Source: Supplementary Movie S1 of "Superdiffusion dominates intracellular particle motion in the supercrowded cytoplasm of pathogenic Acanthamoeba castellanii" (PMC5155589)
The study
The authors film the free-living amoeba and human pathogen Acanthamoeba castellanii (trophozoites on a plastic culture surface) at high speed, track the vesicles, vacuoles and granules inside it, and compare untreated cells with cells given drugs against myosin II (blebbistatin), actin polymerization (latrunculin A) or microtubules (nocodazole).

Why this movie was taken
The file has no descriptive caption. As the first of five movies it is most likely the untreated cell, but this is not stated and a drug-treated cell cannot be excluded. One amoeba is shown in a single panel, in phase contrast, with no fluorescent marker; the tracked particles are the cell's own, from a few hundred nanometres to several micrometres. A bright halo around the cell is a phase contrast effect. Recordings were made at 80 to 99 frames per second at room temperature culture conditions; the file repeats many frames, so the real time per frame is unsure. No clock is printed. Scale bar 10 µm.

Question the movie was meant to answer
How do the particles inside the amoeba move, and how does this relate to the movement and shape of the whole cell?

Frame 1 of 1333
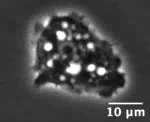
This is a single Acanthamoeba trophozoite, a crawling cell about 25 µm across whose cytoplasm is packed with vesicles, vacuoles and granules. From other work, actin polymerization pushes out its pseudopods, myosin II contracts the cortex and drives cytoplasm forward, and motors carry organelles along microtubules or actin. A particle can therefore be hauled by a motor, swept along by flow, or jostled in a crowded, actively stirred cytoplasm. Tracking particles while watching the cell outline, with drugs removing one component at a time, should help separate these.

The cell appears spread and polygonal rather than rounded, with blunt dark lobes at its corners that hold few large vacuoles. These are probably actin-rich pseudopods or cortex that exclude big organelles, but one frame cannot show which are advancing. Inside, the dark spot in a paler ring is most likely the nucleus with its large central nucleolus. Around it lie round vacuoles of about 1–3 µm, bright because their watery contents are less refractile than the protein-rich cytoplasm; they are probably food vacuoles and pinosomes. The largest, lobed body, about 4 µm, may be several vacuoles touching or fusing, or the contractile vacuole filling. Smaller, fainter particles fill the space between. Nothing yet establishes motion, or whether a drug is present.

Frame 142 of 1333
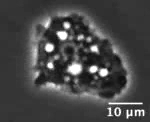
The amoeba is creeping toward the side bearing the broad, vacuole-poor lobes, carrying its contents along. That margin advances by somewhat under 1 µm, and late in the interval the cleft between two of its lobes fills in, leaving a smoother front; this is probably actin-driven protrusion. The opposite margin draws in slightly near the top, while the pointed corner below it stays put, perhaps still adherent.

The nucleus and most large vacuoles shift about 0.4–0.8 µm in roughly the same direction, which fits bulk transport with the cytoplasm better than separate motor hauling. Superimposed on this, particles rearrange: a vacuole between nucleus and front moves about 1.4 µm, as does a smaller one near the lower margin, so both outrun the nucleus. Local flow or motor pulling could explain either.

The lobed body gradually rounds up without clear growth, as if touching vacuoles were coalescing, though a contractile vacuole rounding up or a change of focus remains possible.

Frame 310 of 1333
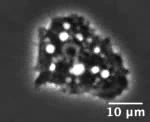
The amoeba keeps creeping in the same direction while its vacuoles change partners within the moving cytoplasm. The nucleus and most large vacuoles again shift about 0.3–1 µm forward together, though the topmost one barely moves, and the upper rear margin draws in by up to 0.7 µm. The lower rear corner stays put, which supports its being an adhesion that has not yet released. The front gains only about 0.2–0.6 µm, but a small point grows from it, perhaps an acanthopodium, the actin-filled spike typical of this genus.

Beside the nucleus, a two-lobed vacuole becomes round partway through, taking a little under half the interval, and its outline shrinks slightly. That is expected if touching vacuoles fused and membrane tension rounded the product, though turning so that one lobe hides behind the other would look the same. Nearer the front, a vacuole's tail separates as a small particle, by fission or simple parting. One particle behind it lags slightly rearward, so transport is not perfectly uniform.

The largest body has regained a side lobe, which weakens my earlier suggestion that it was coalescing; touching vacuoles shifting against each other now seems likelier.

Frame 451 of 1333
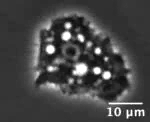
The amoeba is still creeping slowly forward, but its cytoplasm is now clearly not moving as one block. The front lobes gain at most about 0.5 µm, the small frontal point persists and the upper rear margin draws in, while the lower rear corner still holds, probably by adhesion. The nucleus hardly moves, by less than 0.1 µm, whereas the largest body moves more than 0.8 µm past it and several vacuoles advance 0.5–0.75 µm. The pale strand between nucleus and largest body fades late on; whether it was a real link is unclear.

Two small particles on the frontward side travel about 1.2–1.3 µm, obliquely or almost sideways to the creep, and a vacuole near the rear corner turns, then slips about 0.6 µm rearward. Uniform carriage cannot explain such opposed paths; local shear, motor pulling or active stirring could. The largest body's side lobe swings around it without merging, favouring touching vacuoles over coalescence.

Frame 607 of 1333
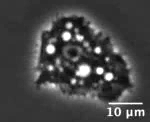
The amoeba's cytoplasm is shearing: the part between the nucleus and the lower margin streams toward the front, while the upper part hardly moves. The largest body, the two vacuoles ahead of it and the small ones beneath all advance about 0.6–1 µm, yet the big vacuoles above and behind the nucleus stay almost still. A small, fainter vacuole on the nucleus's upper frontal side slips back about 0.9 µm. Flow toward an extending edge, perhaps driven by cortical contraction, could produce this pattern, though motors may move individual particles.

At the front, the lower corner lengthens by somewhat under 1 µm into a point as the earlier point shrinks, so protrusion has shifted site. The nucleus moves about 0.5–0.6 µm and its outline becomes oval, either deformed by the shear or tilting.

A small particle leaves its vacuole near the rear corner and travels about 1.8 µm forward. The oblong vacuole above the nucleus now shows separate lobes, probably a touching pair turning in view. It is not the one I suspected had fused: that vacuole, next to it, has stayed round, which fits fusion but could also be two lobes still lined up.

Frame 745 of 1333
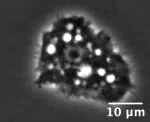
The amoeba's forward stream is still fastest beside the lower margin, but the rest of its cytoplasm now follows at a more even pace. Two small vacuoles beneath the largest body advance about 1–1.2 µm and the two ahead of it about 0.6–0.7 µm, yet the largest body itself moves only about 0.4 µm. The nucleus and several upper vacuoles drift about 0.4–0.6 µm, so the earlier contrast between upper and lower halves has weakened. Such changing shear fits flow redirected by local contraction or protrusion, although motors could add to it.

The lower frontal point itself has stalled, but the margin just beneath it fills out by about 0.75 µm, and a vacuole-poor lobe fills the gap between small points along the upper frontal margin. The cell is thus protruding at two sites at once, probably by actin polymerization, while the upper rear edge draws in again.

The faint vacuole beside the nucleus, apparently the one that slipped back earlier, goes about 0.9 µm frontward and lines up with smaller neighbours. Reversal fits changing flow or bidirectional motor transport. The nucleus looks somewhat rounder again, consistent with relaxing deformation or tilting back. The lobed vacuole above it becomes more compact as its side lobe shifts around it, without clear fusion.

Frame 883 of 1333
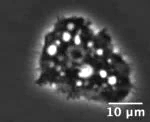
The amoeba's nucleus now catches up with the cytoplasm: it moves about 0.75 µm frontward while the largest body beside it advances only about 0.3 µm, reversing their earlier order. The two vacuoles ahead of that body travel about 0.7 µm obliquely toward the lower front, where the margin keeps filling out by about as much and blunts its point, so flow is probably feeding the protrusion that was already under way there. The upper frontal lobe also sharpens, while the upper rear margin draws in and the lower rear corner still holds.

Above the nucleus, the lobed vacuole's side lobe swings nucleus-ward, then the pair becomes one smooth teardrop whose narrow end points at a faint neighbour. Fusion is possible, but lobes aligning in view would look similar; the stretching may reflect local pull or shear. A blurred particle near the upper rear margin moves roughly 1.1 µm toward the nucleus and sharpens, as another rear vacuole dims. These probably also move vertically, adding a component that two-dimensional tracking would miss.

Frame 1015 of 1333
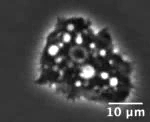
The amoeba's rear cytoplasm is now stirring in opposite directions while the cell creeps on. Behind the nucleus, a faint vacuole travels about 2.5 µm nucleus-ward, the longest path so far, and brightens, while a neighbour about 2 µm away slips roughly 1 µm rearward after first holding still. A local swirl or motor pulling could explain this; the brightening probably reflects vertical movement, or overlap with a fainter particle there.

Elsewhere transport is more coherent: the nucleus gains about 0.7 µm, and the largest body and most frontward vacuoles nearly as much, about 0.6 µm. Much of the forward face barely moves, but the lower frontal margin still fills out by about 0.5 µm, so the cytoplasm is pressing both into lobes already made and toward a margin that is still extending. The upper rear margin draws in, leaving a sharper point at its top end, perhaps still adherent; cortical contraction would fit.

The nucleus looks rounder and crisper, through relaxation or better focus. The teardrop vacuole shortens and regains a small knob as its faint neighbour disappears, weakening the case for completed fusion.

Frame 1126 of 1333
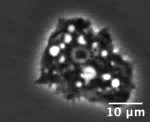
The amoeba keeps creeping, and the opposed stirring in its rear cytoplasm continues. The vacuole behind the nucleus goes about 1 µm nucleus-ward and turns more upright, while an elongated particle nearer the rear corner shrinks and slips about 1.8 µm rearward, mostly in the second half. This late acceleration fits a switch to motor pulling or a shift in local flow.

The nucleus and the frontward vacuoles each gain about 0.6–0.7 µm, but the upper rear ones only about 0.3–0.4 µm, so the cytoplasm is still being drawn out toward the front. A small point regrows by about 1 µm at the lower front and the margin beneath it gains about 0.5 µm, probably by actin polymerization. The upper rear margin draws in again with its top point, which weakens my suggestion that this point was adherent; the lower rear corner holds.

A faint particle below the largest body brightens into a stalk on it without clear growth of the body, so contact or overlap is as likely as fusion. The teardrop vacuole skews frontward, consistent with lobes shifting or shear.

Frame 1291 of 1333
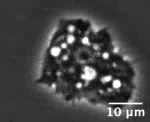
The amoeba keeps creeping, and its nucleus again outruns its neighbours. The nucleus gains about 1 µm and the teardrop vacuole above it at least as much, while the largest body hardly moves and the topmost vacuole stays still. This slip between close neighbours again points to local flow, or to some organelles being held back.

Near the rear corner, two small particles move about 1–1.2 µm toward the front, mostly early for the inner one. One is probably the particle that had slipped rearward, so its direction has reversed, as changing flow or bidirectional motors could produce.

At the front, the lower point is absorbed as the margin above it fills out by about 0.7 µm. The rear margin draws in by up to 1 µm beside the lower corner, leaving that corner as a narrower, still fixed spike; contraction pulling against adhesion would fit.

The largest body gains a second lobe on its nucleus-facing rear side, with a notch between it and the older side lobe. Its stalk brightens, then dims but stays attached. The body therefore looks like a cluster of touching vacuoles coming in and out of view; its small gain in apparent area belongs to these lobes and gives no support for fusion or filling. The oval vacuole ahead of it tilts and becomes two-lobed, probably another touching pair turning in view.

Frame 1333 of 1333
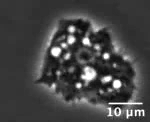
The amoeba shifts little as a whole, but this interval is only about a quarter to a third as long as the earlier ones, so the creep need not have stopped. The nucleus and the large vacuoles around it move about 0.1–0.3 µm, which for the upper rear ones is at least their usual pace; the vacuoles nearest the front gain less than 0.1 µm, slower than before. One small vacuole behind the nucleus stands out: it starts slowly, then goes about 0.8 µm nucleus-ward and elongates along an oblique axis. A flow broad enough to explain this would carry its neighbours too, so motor pulling or a very local stream seems likelier; the elongation may be stretching, or a touching pair turning in view.

The largest body stays almost put and the rear corner still holds. The front gains at most about 0.2 µm, and a bright spot in its cleft fades, perhaps as that margin changes shape or height.

Across the movie, particle motion mixes forward carriage with the creeping cell, changing shear between neighbours, and individual runs with reversals. That fits an actively stirred cytoplasm, but without drug comparison the movie cannot assign each part to myosin, actin or microtubules.

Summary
The amoeba creeps by changing its outline unevenly while its crowded cytoplasm flows and stirs. From frame 1 to 1333, its front gains from about 1 µm at a lagging cleft to about 4.5 µm at the lower frontal lobe, its lower flank spreads outward by about 2 µm, and its upper rear margin draws in by about 3 µm. Its lower rear corner holds and becomes a spike, probably an adhesion under tension. Protrusion is active at several sites: a small frontal point by frame 310, a lower point by 607, the margin beneath it from 607 to 1126, and an upper lobe that fills in between about 607 and 883. From other work, actin polymerization extends such lobes and myosin II contracts the cortex; neither is visible here.

The nucleus, largest body and frontward vacuoles advance about 5–6 µm, the upper rear ones only about 2–3 µm. Shear is clear from 310 to 745; later the nucleus moves past the largest body (745–883, 1126–1291). Small particles make opposed runs behind the nucleus (883–1126), and one probably reverses by 1291. Real durations are unknown because the file repeats frames.

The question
The movie answers the question partly. Most particles drift with the creeping cell, as frames 1 and 1333 show. They do not move as one block: neighbours shear past each other (310–745), and some small particles move sideways, rearward or in separate runs (451, 1015–1126, 1333). Shape and transport seem linked, because frontward vacuoles keep moving toward the lower frontal margin while it fills out (607–1126), and the rear draws in as contents advance. That is correlation only, and the link is loose: the nucleus stood still at 310–451 while the largest body moved past it. Flow, motors and active stirring cannot be separated without an identified drug comparison. The paper's other movies show that contents and outline can differ: in one, vacuoles rearrange while the outline stays fixed (Movie S5), and in another almost nothing moves (Movie S2). Their treatments, and the untreated state here, are not stated.

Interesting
1. The nucleus advances about 5 µm, farther than most of the front margin ahead of it, and the rearmost and frontmost large vacuoles separate by about 3 µm, steadily until frame 1126 (frames 1, 1333). The cytoplasm may be stretching along the migration axis as contents fill existing and growing lobes. The displacement is fairly certain, its cause is not. Flow mapping in many cells, with and without blebbistatin, would test it.

2. Vacuoles touch, rotate and change outline, but no fusion is confirmed. The best candidate is a two-lobed vacuole beside the nucleus that turns round by about frame 240 and keeps that shape for some 600 file frames. The largest body never visibly empties, and by 1291 it looks like a cluster with several lobes rather than one contractile vacuole. Vacuoles could be tethered or merely crowded together. I am moderately confident of contact, less so of tethering. Three-dimensional imaging with membrane and fluid-phase dyes would separate contact from fusion; a contractile-vacuole marker and osmotic shifts would identify the largest body.

3. The lower rear corner holds while the margin beside it retracts. Delayed adhesion release could influence internal flow; fixation is clear, the influence is a guess. Interference reflection microscopy, traction measurement or laser-cutting the spike during particle tracking would test it.

